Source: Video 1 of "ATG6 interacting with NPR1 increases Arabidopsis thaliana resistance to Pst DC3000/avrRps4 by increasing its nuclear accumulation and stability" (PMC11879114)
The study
The authors examine how the plant immune regulator NPR1, a receptor for the defence hormone salicylic acid (SA), relates to the autophagy protein ATG6, using Arabidopsis and Nicotiana benthamiana plants.

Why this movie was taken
It is the comparison condition for a companion movie in which NPR1-GFP is co-expressed with ATG6-mCherry. Here N. benthamiana leaves transiently co-express, by Agrobacterium infiltration, NPR1-GFP and free mCherry. The text cites the movie with an experiment in which leaves, 2 days after infiltration, were soaked in 1 mM SA for 24 h before imaging; the caption itself does not state the treatment, so SA is likely but not certain. Laser scanning confocal microscopy, single panel. Green is GFP fluorescence (488 nm excitation, 500-550 nm detection) and reports where NPR1-GFP is; no mCherry signal is displayed. Scale bar 50 µm. No clock is printed, and the frame interval and total duration are not stated.

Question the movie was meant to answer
How is NPR1-GFP distributed in leaf cells when co-expressed with free mCherry, and does that distribution change over the recording?

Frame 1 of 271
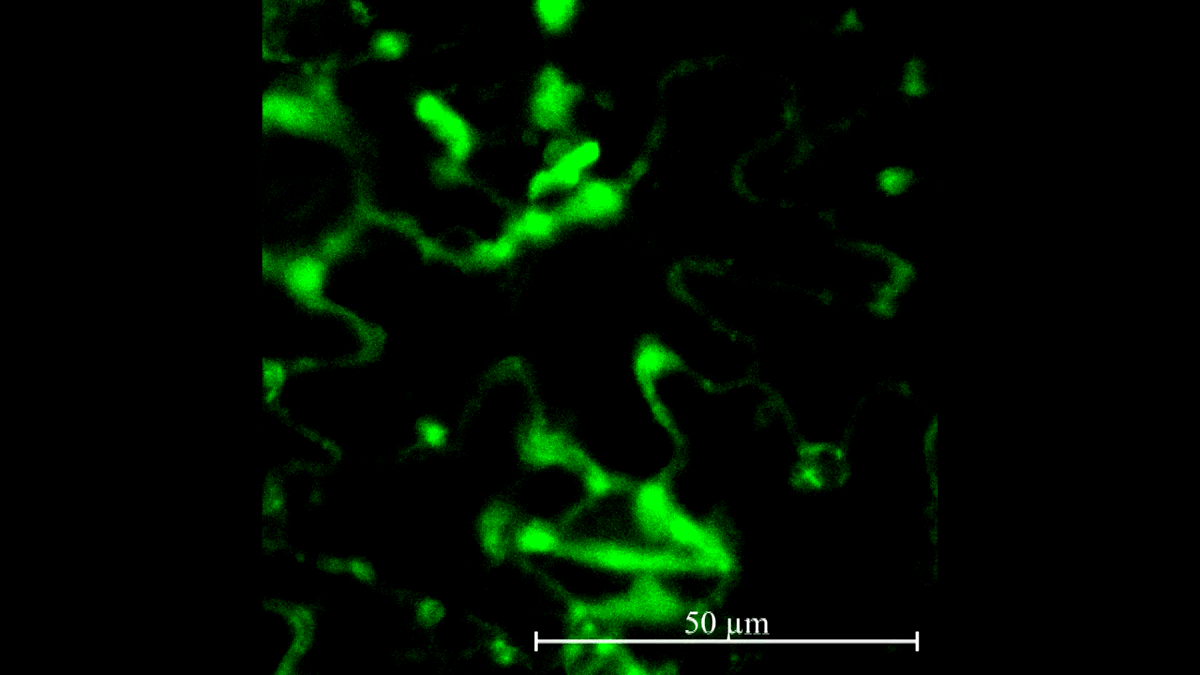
These are most likely leaf epidermal pavement cells, each filled by a large vacuole that presses the cytoplasm into a thin layer along lobed walls, with strands crossing the vacuole. Actin and myosin normally keep that cytoplasm streaming. The cells have been made to produce NPR1-GFP alongside free mCherry, which serves as the control for ATG6-mCherry. From other work, resting NPR1 is held largely in the cytoplasm as oligomers; SA promotes its release and entry into the nucleus, where it coactivates defence genes, and can also gather it into cytoplasmic and nuclear condensates (PMC11540436). The movie asks where NPR1-GFP sits without added ATG6, and whether that changes.

At the start, NPR1-GFP lies mainly in the cytoplasm: it traces the wavy cell margins and fills thick strands and their junctions, leaving the vacuoles dark. Expression is uneven between cells, as expected of transient transformation. The protein is also concentrated in rounded bodies about 3-5 µm across and in two intense rods about 10 µm long. These could be NPR1 condensates, overexpression aggregates or thick cytoplasmic pockets. A ring-like compartment about 7 µm wide with bright patches may be a nucleus or cytoplasm wrapped around an organelle; without a nuclear marker, nuclear NPR1 cannot be assigned confidently.

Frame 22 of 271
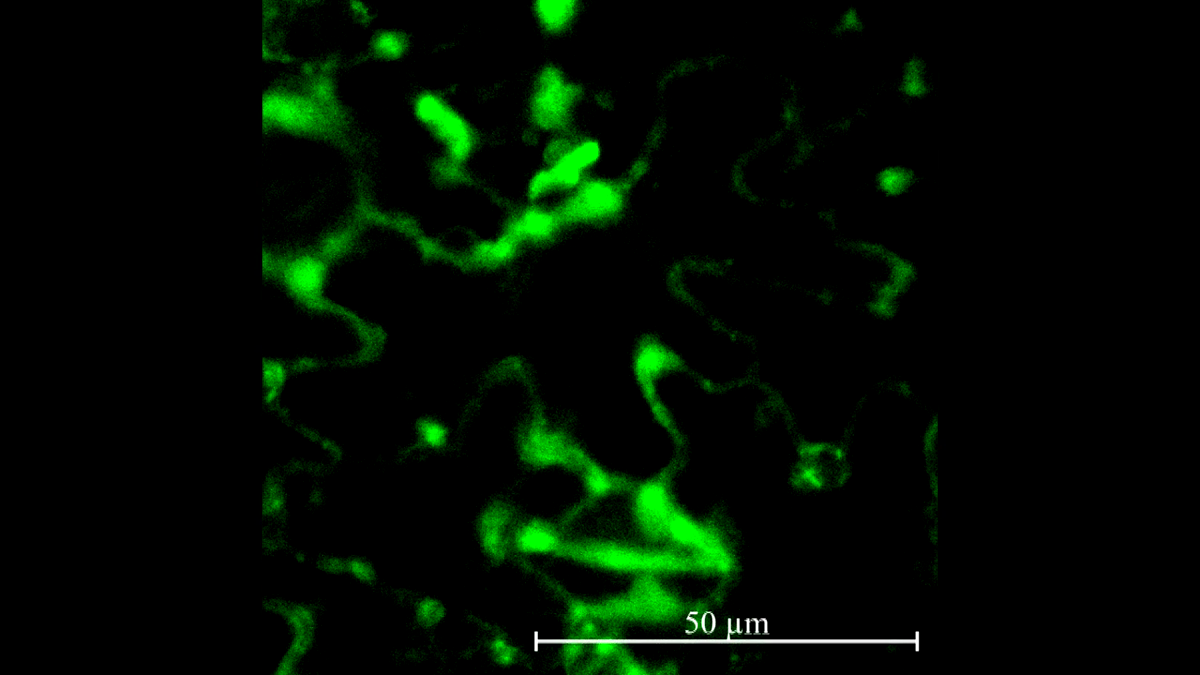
NPR1-GFP does not visibly redistribute over this interval. The cytoplasm along the lobed walls, the thick strands and their junctions, the rounded bodies, the two intense rods and the ring-like compartment all keep their positions, shapes and relative brightness, and the vacuoles stay dark. No new bodies form, and none fuse, move or dissolve.

This shows no sign of cytoplasmic streaming, which in healthy leaf epidermal cells usually reshapes strands within seconds to minutes. Either the frames span too little time for that, or the cytoplasm is unusually still. Even the fine grain of the signal looks unchanged, so this stretch may be a single scan held over many frames, and the stillness cannot yet be read as stable NPR1 or arrested streaming. It also cannot separate condensates from aggregates or thick cytoplasm, since fusion or exchange with the surroundings would need later scans to reveal.

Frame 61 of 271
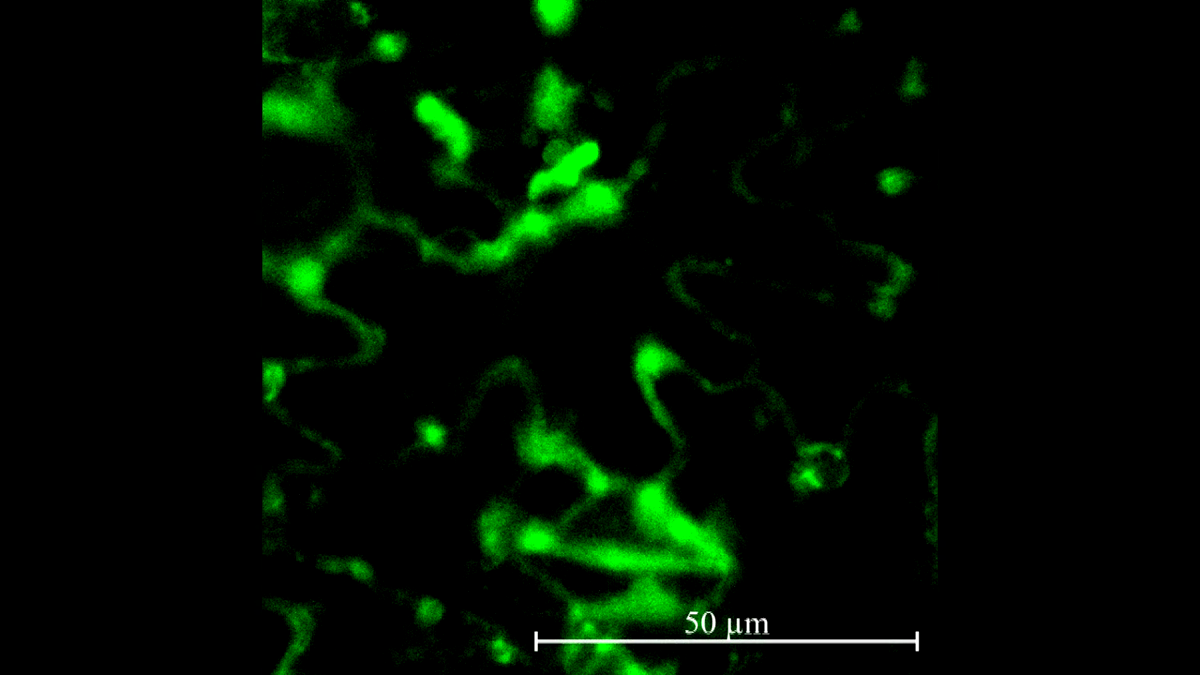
NPR1-GFP keeps its overall cytoplasmic distribution while fine structures change slightly in opposite directions. The signal's grain has changed, so the cells have been rescanned. Both rods, the large bodies and the thick strands remain, and none fuses, splits or dissolves.

The bright patch beside the dark part of the ring-like compartment spreads from about 6 to 8 µm², a rounded body beside one rod brightens a little, and a cytoplasmic hook in a weakly expressing cell ends in a more distinct bead. Meanwhile the wall-lining cytoplasm of the weakly expressing cells dims by about a fifth, and the thin strand bordering the large vacuole of a brighter cell dims by a similar amount.

Bleaching could dim NPR1-GFP but would not brighten neighbouring structures. Slow cytoplasmic movement could do both; so could a slightly different focal plane, which is a real possibility because the companion recording from this study plainly steps through tissue depth. Until that is settled, the surviving rods may show extent through the cell as much as persistence in time, and solid-like assemblies and cytoplasmic pockets both remain possible. The dark part of the ring does not fill, so no nuclear accumulation is evident.

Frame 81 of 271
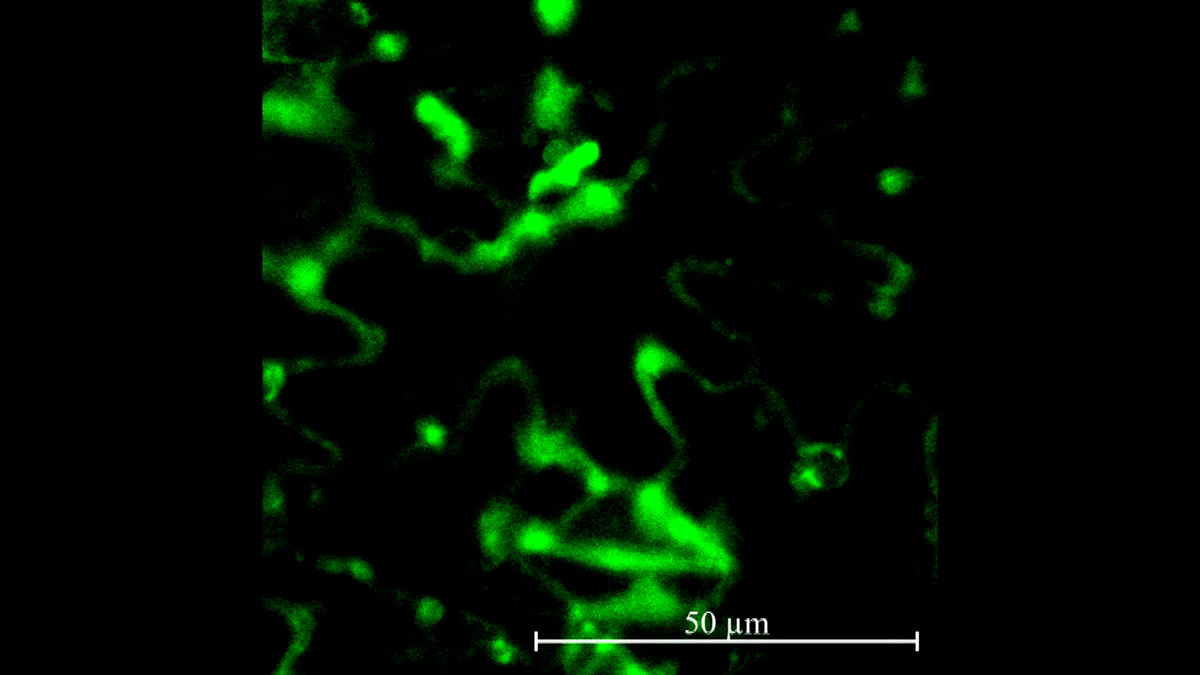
NPR1-GFP shows no redistribution over this interval. It stays in the wall-lining cytoplasm, thick strands, rounded bodies and two rods, while the vacuoles remain dark. The ring-like compartment keeps the same bright patches and gains no diffuse interior signal that would suggest nuclear entry.

Even the fine grain of the signal is unchanged, so these frames repeat one scan and add no biological information. The stillness is therefore not further evidence that the rods are solid, that streaming has stopped or that NPR1 is stable. So far the case rests on three distinct scans, in which large assemblies and strands were retained while thin cytoplasm dimmed and a few small structures brightened. Those scans could be successive times or neighbouring focal planes. Condensates, aggregates and thick cytoplasmic pockets all remain possible.

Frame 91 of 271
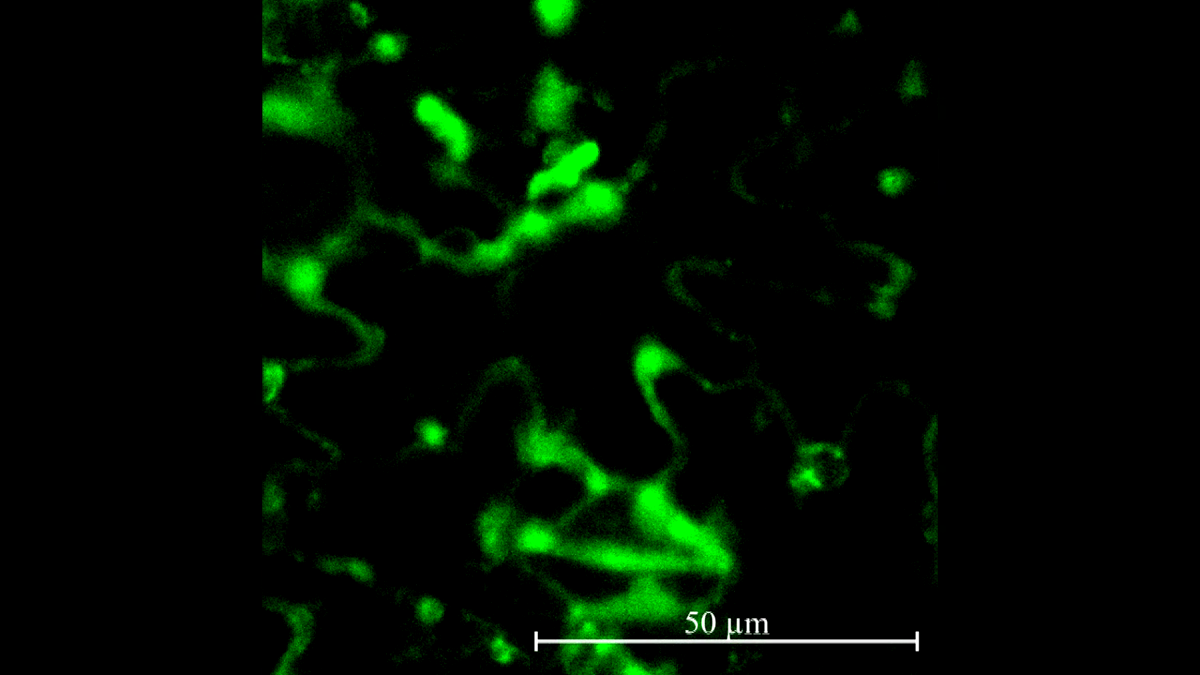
The thin cytoplasm differs slightly around an unchanged framework, while NPR1-GFP keeps its overall cytoplasmic distribution. The signal's grain has changed, so this is a new scan. A fine loop of cytoplasm on the upper thick strand, already faintly present, arches a little more clearly around a dark space about 4-5 µm wide, and a faint branch below that strand becomes visible where there was almost no signal. The loop probably wraps an organelle or a small bulge of vacuole that excludes NPR1. Slow cytoplasmic movement could explain both changes; so could a small shift in focal depth that brings the branch into the optical section.

The rounded body beside the second rod and the bright patch in the ring-like compartment are each slightly stronger again, continuing the earlier trend. Both rods and the thick strands are retained, without fusion or dissolution, which fits solid-like or anchored structures but also bodies thick enough to span neighbouring planes. The ring-like compartment's dark part gains no diffuse signal, so nuclear entry is not evident.

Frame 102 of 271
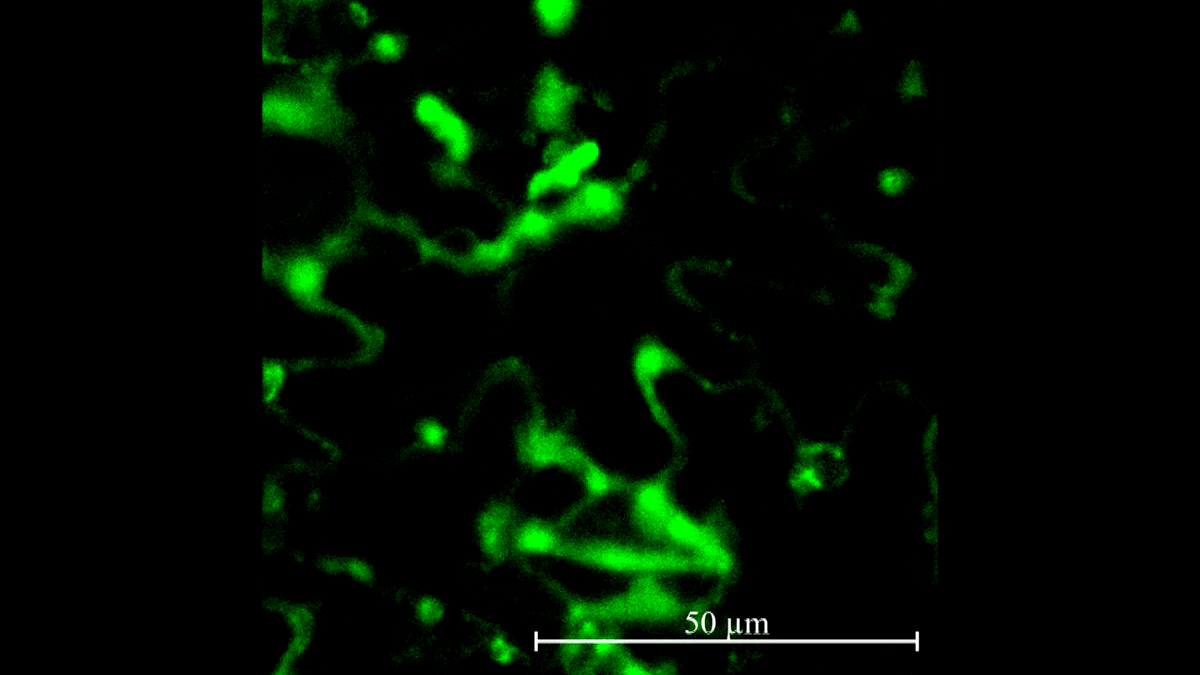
NPR1-GFP shows no redistribution here. It stays in the wall-lining cytoplasm, the thick strands and their junctions, the rounded bodies and the two rods, and the vacuoles remain dark. The loop on the upper strand keeps its arch, and the ring-like compartment gains no interior signal, so there is still no sign of nuclear entry or of new condensates.

The fine grain of the signal also appears unchanged, so this stretch is probably the same scan held on screen, with little or no biological time passing. The loop's persistence therefore cannot yet show whether it is a lasting fold of cytoplasm around an organelle or a passing shape, and the rods' stillness adds nothing to the case for solid-like assemblies. The evidence for a stable, mainly cytoplasmic NPR1 pool still rests on the few distinct scans seen so far.

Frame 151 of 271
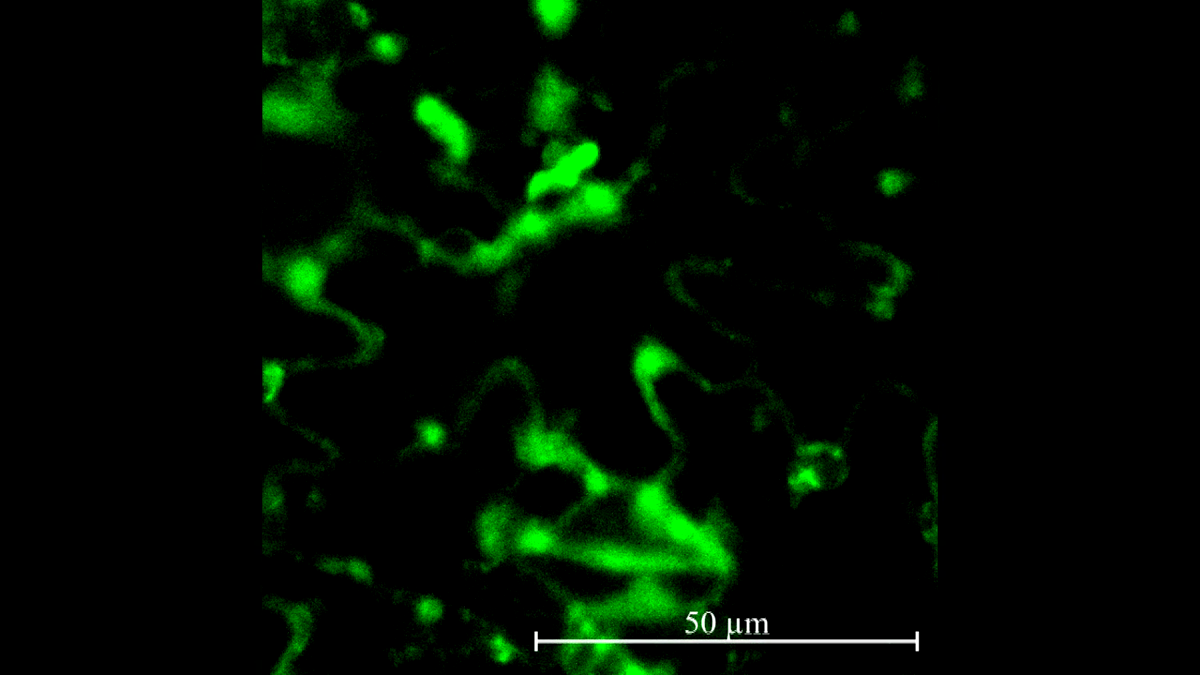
A streak of cytoplasm comes up beneath the upper thick strand, while the rest of the NPR1-GFP pool stays in place. The faint branch there first becomes a sharp, narrow streak and then a diffuse patch about 2-3 µm wide and 6 µm long, with roughly three times its earlier signal. Its soft edges and low brightness argue against a new NPR1 condensate; it looks like a side fold of the cytoplasmic layer.

Several small NPR1-GFP bodies strengthen over the same two scans: one beside the wall near the ring-like compartment, a crescent among the lower isolated bodies, and the ring's own bright patch, which spreads to about 10 µm². At the same time the strand bordering the large vacuole dims by about a quarter, and the margins of weak cells dim by up to a third. These opposite changes are steady in direction, with nothing seen travelling along the strands. From other work, organelles in these leaf cells average about 1 µm per second, though many barely move (PMC4591342). Gradual refocusing through the cytoplasm fits this better than bleaching or streaming, although slow rearrangement cannot be excluded.

The loop and both rods are retained, but this cannot yet distinguish lasting structures from tall ones. The ring's dark part does not fill, so nuclear entry is still not evident.

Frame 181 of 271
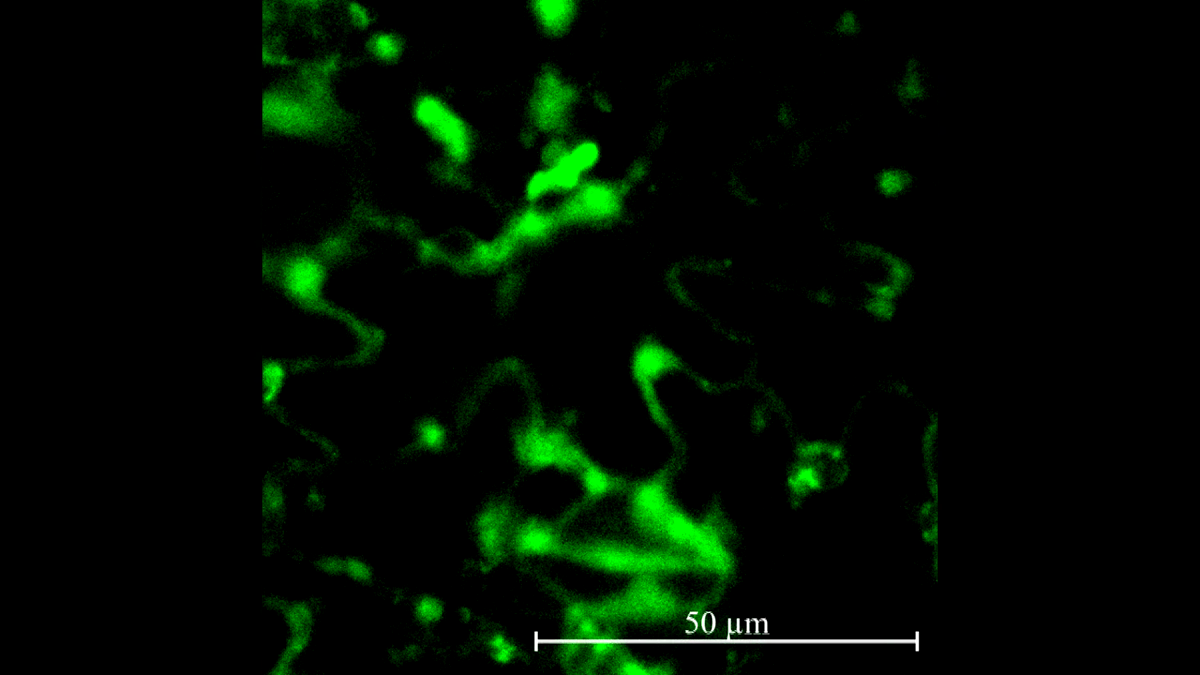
NPR1-GFP stays mainly cytoplasmic while small structures continue to come up and thin cytoplasm continues to fade. The signal's grain is held through this interval and changes only at the end, so the stretch contains one new scan. In that scan the pocket beneath the upper thick strand is about a fifth stronger, keeps its width of just over 2 µm and joins the strand more visibly, as expected of a fold or side branch continuous with it rather than a separate NPR1 condensate.

The small body near the ring-like compartment, the crescent among the lower isolated bodies and the ring's bright patch also strengthen slightly again. The loop's arch is a little fainter but still surrounds its dark space, and the strand bordering the large vacuole dims by a further tenth. This one-way pattern fits a slowly shifting focal plane, with bleaching adding some dimming.

Both rods and the thick strands remain the most prominent NPR1-containing structures, though one rod's brightest part is now somewhat shorter than at the start and the other's somewhat longer. The ring's dark part does not fill, so nuclear entry is still not evident.

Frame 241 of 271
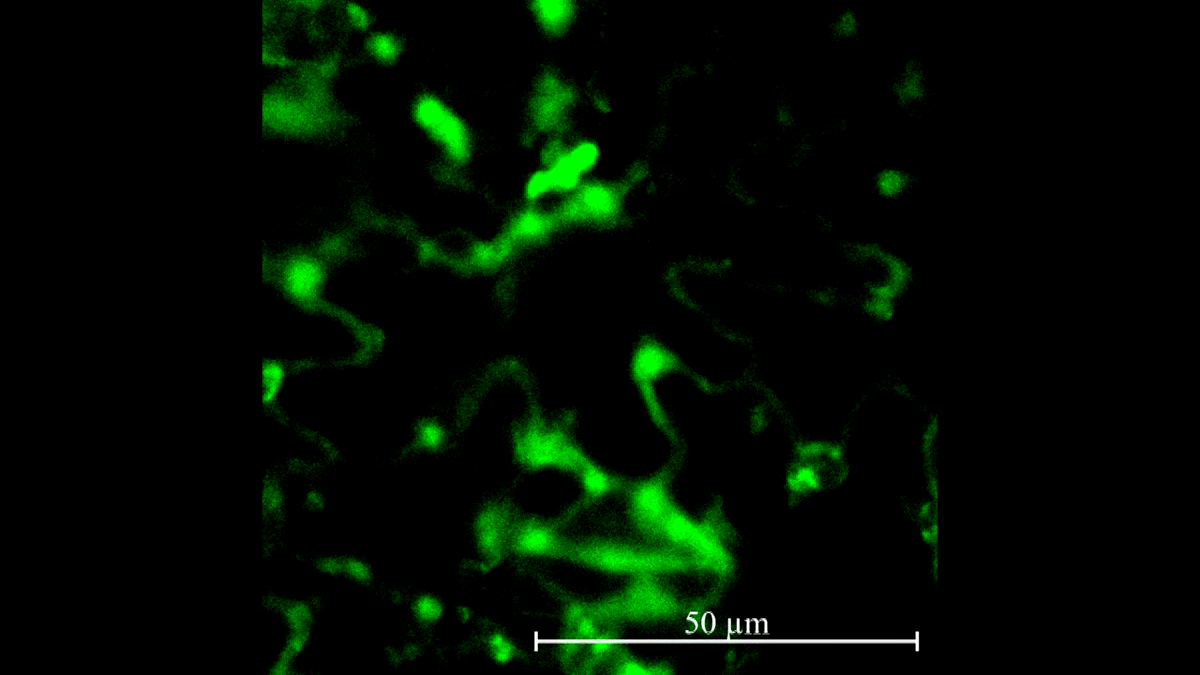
The pocket of cytoplasm beneath the upper thick strand loses about a third of its signal in the next scan and then partly recovers, keeping a soft outline about 2 µm wide. It does not drain away. A fold of cytoplasm that wavers slightly, or lies unevenly through the optical section, would behave like this; a growing NPR1 condensate would not.

Elsewhere the trends continue. The small body beside the wall near the ring-like compartment, the crescent among the lower isolated bodies and a pair at the field's edge become brighter, while the strand bordering the large vacuole and the margins of weak cells dim further. Neighbouring structures moving in opposite directions cannot be bleaching alone; a gradual change of depth or slow rearrangement of the cytoplasm is more likely, and newly formed NPR1 bodies remain a less secure reading.

The loop still encloses its dark space. Both rods stay in place, one slightly shorter in its brightest part and the other little changed. They are close to saturation, so their steady brightness cannot exclude some loss of NPR1-GFP. The ring-like compartment keeps its bright patches and dark part, so NPR1-GFP remains mainly cytoplasmic with no evident nuclear entry.

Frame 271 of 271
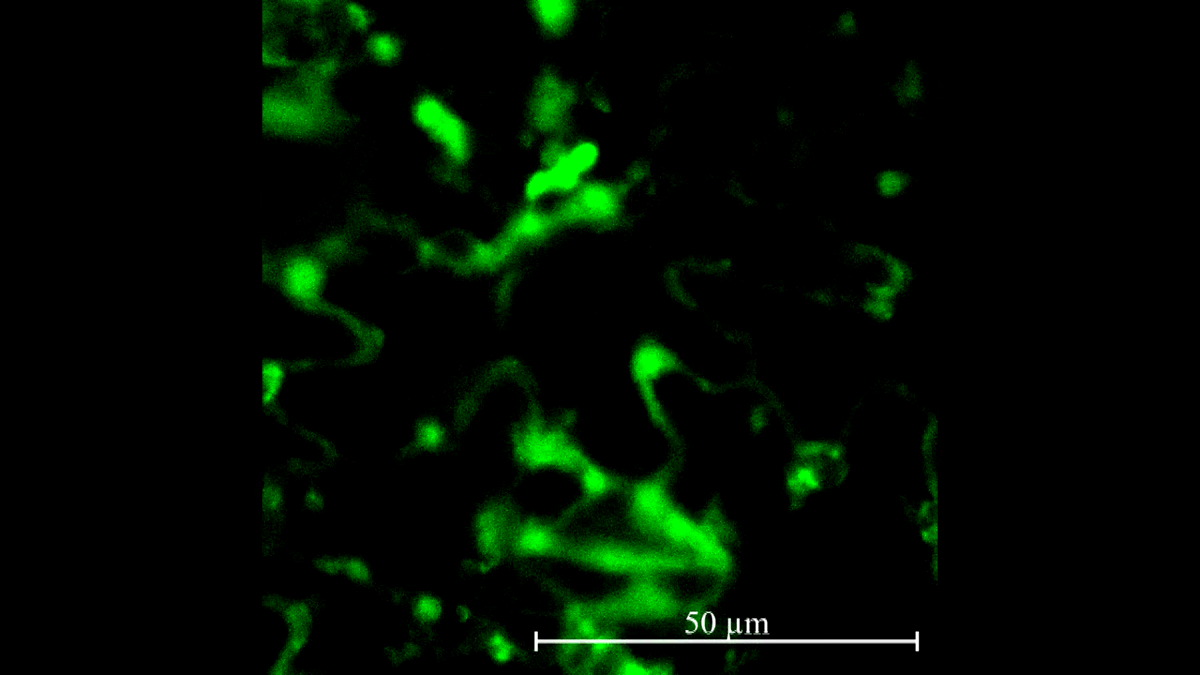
The cytoplasmic side branch beneath the upper thick strand becomes slimmer and sharper, while the rest of the NPR1-GFP pool holds its place. The earlier scan is held until the last frame, where the branch appears as a curved strand reaching the upper one, with its peak signal about half again as strong. It probably wavers slightly or is cut at a different depth, and it does not behave like a growing NPR1 condensate.

The thinnest margins of the weakly expressing cells fade a little more and break into segments. The loop, thick strands and both rods remain.

Over the whole recording, NPR1-GFP with free mCherry stays mainly cytoplasmic, with no visible nuclear influx. Large bodies neither fuse nor dissolve, but several small ones have risen steadily from near background, while the strand bordering the large vacuole has lost about two thirds of its signal. Such smooth, one-way changes in opposite directions, without streaming, suggest that the ten scans step or drift through depth, so they may describe the cells' third dimension more than their behaviour in time. A steady nuclear pool cannot be excluded without a marker, and the movie alone cannot show what ATG6 would change.

